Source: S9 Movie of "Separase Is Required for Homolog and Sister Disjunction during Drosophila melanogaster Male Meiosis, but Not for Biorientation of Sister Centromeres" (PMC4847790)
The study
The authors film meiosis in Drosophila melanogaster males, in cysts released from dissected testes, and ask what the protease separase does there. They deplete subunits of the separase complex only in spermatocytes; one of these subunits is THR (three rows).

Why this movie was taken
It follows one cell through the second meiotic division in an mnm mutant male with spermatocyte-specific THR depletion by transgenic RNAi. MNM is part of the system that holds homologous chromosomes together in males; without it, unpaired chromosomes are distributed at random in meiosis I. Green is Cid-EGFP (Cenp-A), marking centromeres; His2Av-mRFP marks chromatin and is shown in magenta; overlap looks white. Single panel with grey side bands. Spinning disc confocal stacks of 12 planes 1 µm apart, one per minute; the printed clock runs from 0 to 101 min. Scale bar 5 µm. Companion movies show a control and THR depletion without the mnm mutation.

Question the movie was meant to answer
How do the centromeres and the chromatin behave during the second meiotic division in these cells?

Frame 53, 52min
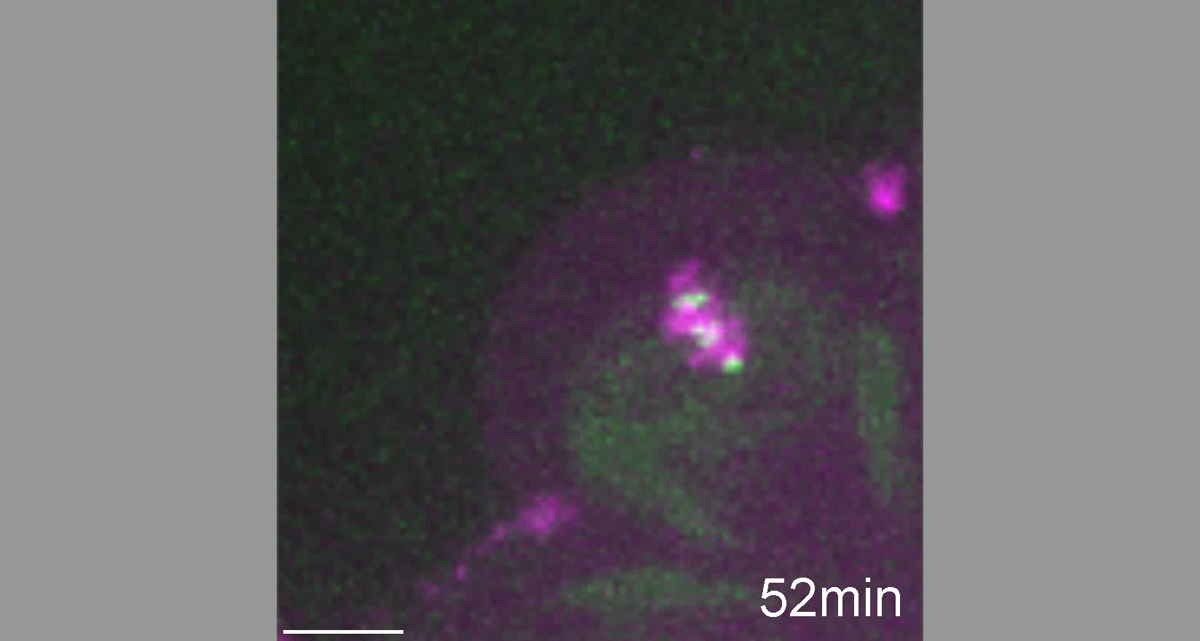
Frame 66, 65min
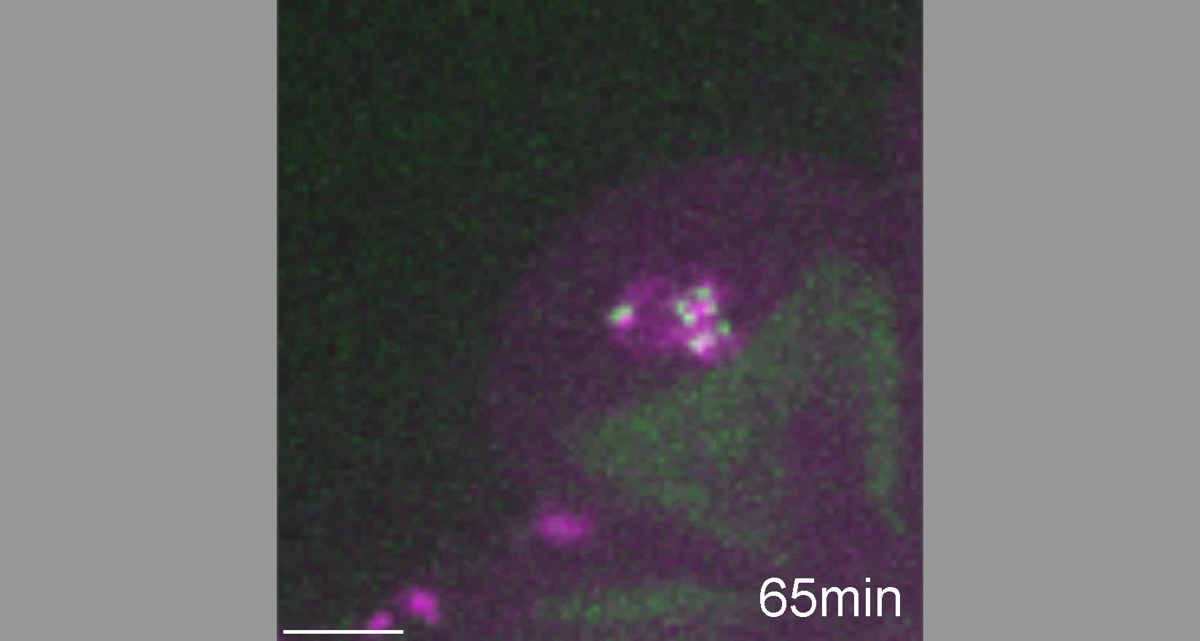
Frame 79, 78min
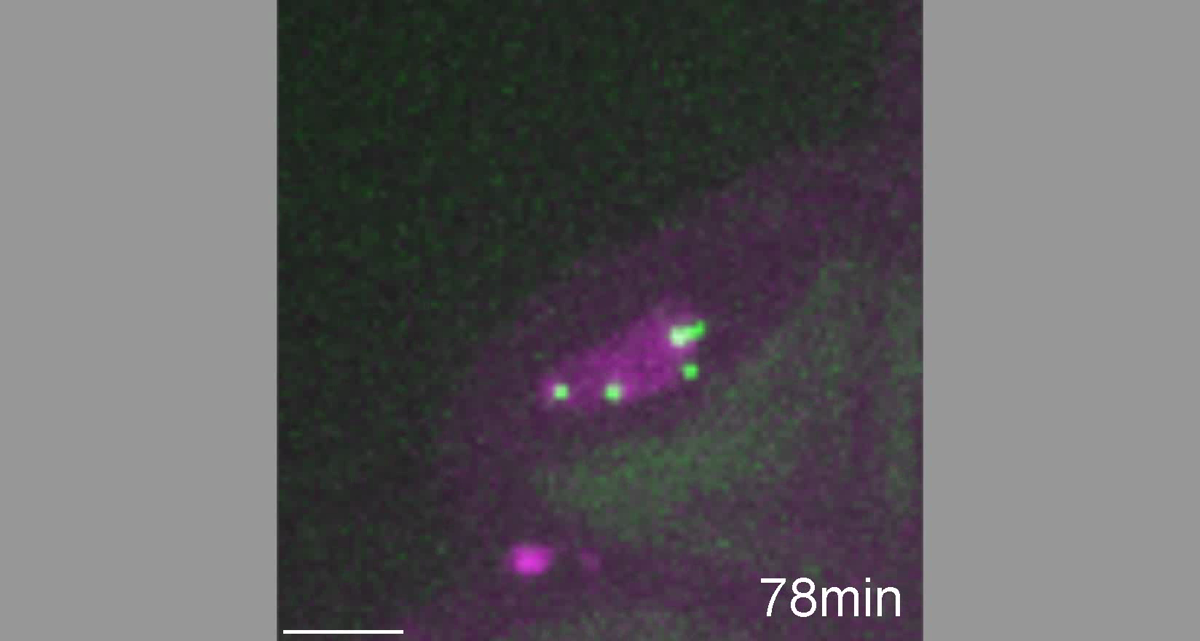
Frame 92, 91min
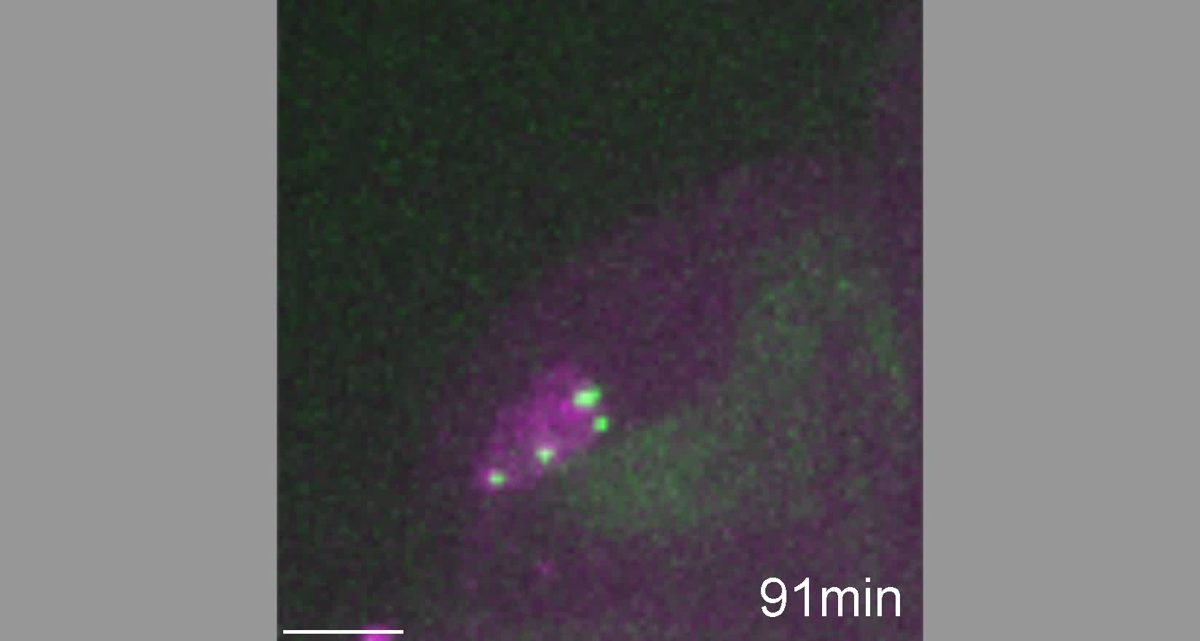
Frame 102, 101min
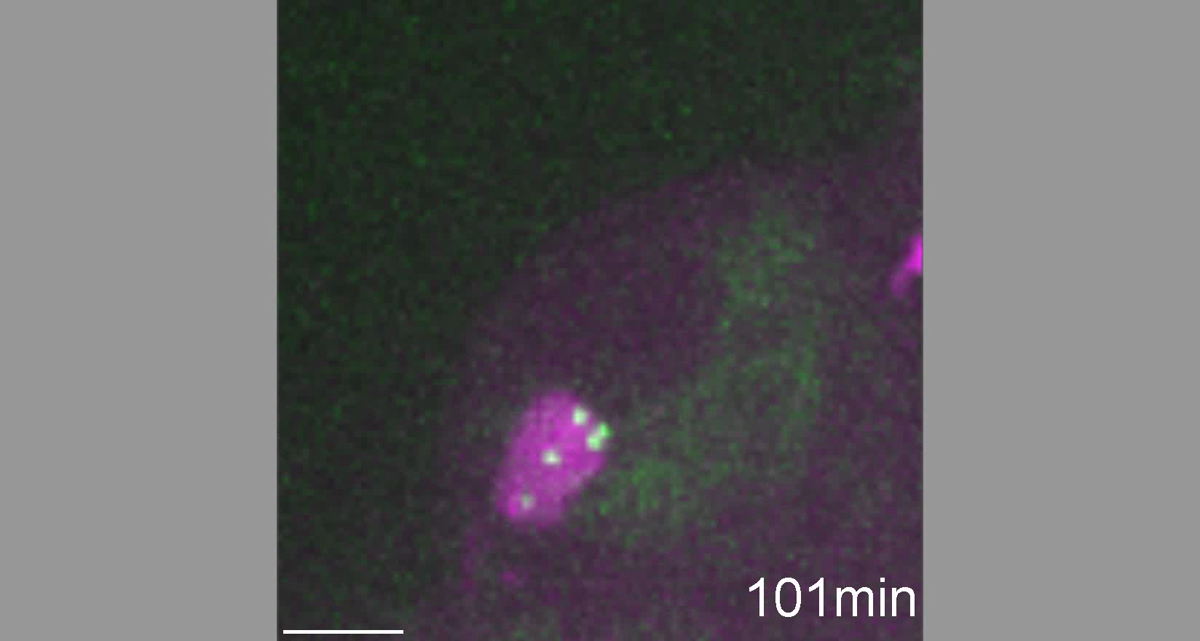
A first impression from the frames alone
Centromeres leave the plate in steps and unequally, not as one synchronous anaphase. The frames show two Cid foci at one end of the plate jumping poleward together between about 63 and 65 min, while at least six foci stay behind. The cluster at the other end of the plate separates clearly only from about 68-69 min. By 78 min the signal is lopsided: one tip focus and one trailing focus on one side, and a brighter group on the other. Separase normally releases all sister pairs almost together, so bi-oriented chromosomes should divide evenly. Staggered, unequal movement suggests that, once anaphase forces start, each joined chromosome yields or is dragged according to its own attachments. Some joined sister pairs may go whole to the stronger side. That would turn an all-or-none chemical trigger into a chromosome-by-chromosome mechanical contest. Foci overlap in projection, so the sister identities are inferred.

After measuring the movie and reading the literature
Unsplit chromosomes seem to leave whole, in turn
In one fly sperm-precursor cell that cannot cut the ties between chromosome copies, two of five chromosomes leave the middle a few minutes apart and to the same side, apparently each with both copies, while the other three move little.

In the second meiotic division each chromosome is two sisters joined at the centromere, and separase cuts the join. Here separase is disabled by THR depletion and mnm leaves chromosomes single. This one cell has five, seen as five Cid foci. What follows is 1 of 1 cell, from a projection, without chromosome labels, microtubules or 3D tracks.

The reader saw centromeres leave in steps and unequally. That holds. At frames 62-64 the foci have become ten, read as five pairs along one axis. Between frames 64 and 65 one pair-sized signal runs out, 3.8 um from the reference by frame 67; eight foci stay. A second, from the bottom of the plate, separates clearly at frames 69-70, though its axial drift begins at 66-68, so the stagger is 2 to 5 minutes.

Two corrections. The second goes to the same side as the first. And the brighter group shows no clear run the other way: from frame 62 to 78 the leavers move 5.1 and 3.7 um, the rest about 1 um or less, with cell drift of similar size.

Are the leavers whole chromosomes? Total Cid is 183 before and 184 after, and the leaving side has 34.7+/-2.3%, which excludes a full split of sisters. It does not by itself exclude two single sisters of different chromosomes. The bottom one was isolated as a pair and closes into one dot, so it is very probably whole. The tip is less sure: it lay merged with its neighbour in frames 51-58, and that neighbour's foci are unusually far apart, up to 1.29 um. Matching intensities, 26, 31, 38 and 90 against interphase 26, 32, 36 and 42+48, favour a whole chromosome.

The control splits its pairs within two to three frames, though it too has a faint laggard. The THR-depleted companion looks similar by eye, but was not tracked, carries bivalents and ends 3:3.

The paper says sisters do not move apart and that each pair coalesces on an undivided mass (Fig 4A). It gives no timing per chromosome or share between sides. In uno mutants with working separase, half-spindle counts were equal in 37 of 37 cells.

The cause is untested. A tug-of-war, faulty attachment from the start and an off-centre spindle all fit; the gap sizes before departure do not single out the leavers. The outcome is what failed cohesion release predicts. The stagger and 2:3 share are the unreported remainder, and need 3D tracking in many cells.

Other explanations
(1) Full equational split hidden by tilt: left share should be 50%; measured 34.7+/-2.3%. 5%. (2) T is one sister from each of the two top chromosomes, and the widely spaced 'U' is their partners. The 35% share does not exclude this, because two singles count the same as one pair, and the large U gap (up to 1.29 um, against the paper's metaphase mean near 0.73 um) speaks for it. Against: two halves of the two dimmest chromosomes would give about 29 and leave 36, 42, 48, which does not fit D at 31 (arithmetic on; modest strength). 20%. (3) Residual THR frees some chromosomes: B's sisters close instead of parting. 5%. (4) T and B never properly bioriented and simply ran at anaphase; both were split along the axis at frames 62-64 but narrowly; cannot be excluded. 35%. (5) Off-centre spindle or drift: cannot move T 5 um relative to the others, but can bias the side and blur the small shifts of U, M, D. 15% as contributor. (6) Ordinary laggards: S7 also has a faint focus trailing at frames 48-49, so late arrival alone is not special.

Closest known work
Nearest, opened: PMC4847790 (source): same experiment; sisters fail to separate and pairs coalesce. What is left as new is only the timing per chromosome and the 2:3 share, in one cell. PMC7529252 (passages opened): uno mutants, univalents with working separase; half-spindle Cid counts in meiosis II always equal (37 of 37 cells); a contrast. PMC3084865 (passages opened): Arabidopsis separase mutant, fixed meiocytes with non-disjunction and uneven centromere distribution; no live timing. PMC13175033 (passages opened): synchrony of normal sister separation in fission yeast; not unseparated chromosomes. Abstract only: PMC1820851 (asynchronous segregation after Rad21 depletion, separated sisters), PMC3149067 (uncoordinated cohesion loss in long metaphase). Mouse separase knock-out papers were not read.

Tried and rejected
Withdrawn from my first draft: that the two leavers were the least stretched 'just before T left'. Frame 65 is after T left; at frame 64 T and B are 0.62 and D, which stays, is 0.65; at frame 63 T equals U (0.62). Withdrawn: that U and M pull together again, and that four left-behind pairs alone exclude single sisters. Not supported: a separate poleward run of the far group. Limits: pair links by hand; cell edge noisy after frame 70; S7 blob detection at low smoothing gave many background peaks, so only strong foci were used; some foci reach 250 or more in green, which underestimates the brightest, mostly in the right group, so its true share may be higher. The 2-of-5 share could range from 32 to 49% depending on which chromosomes left, so share alone is a weak test of which ones.

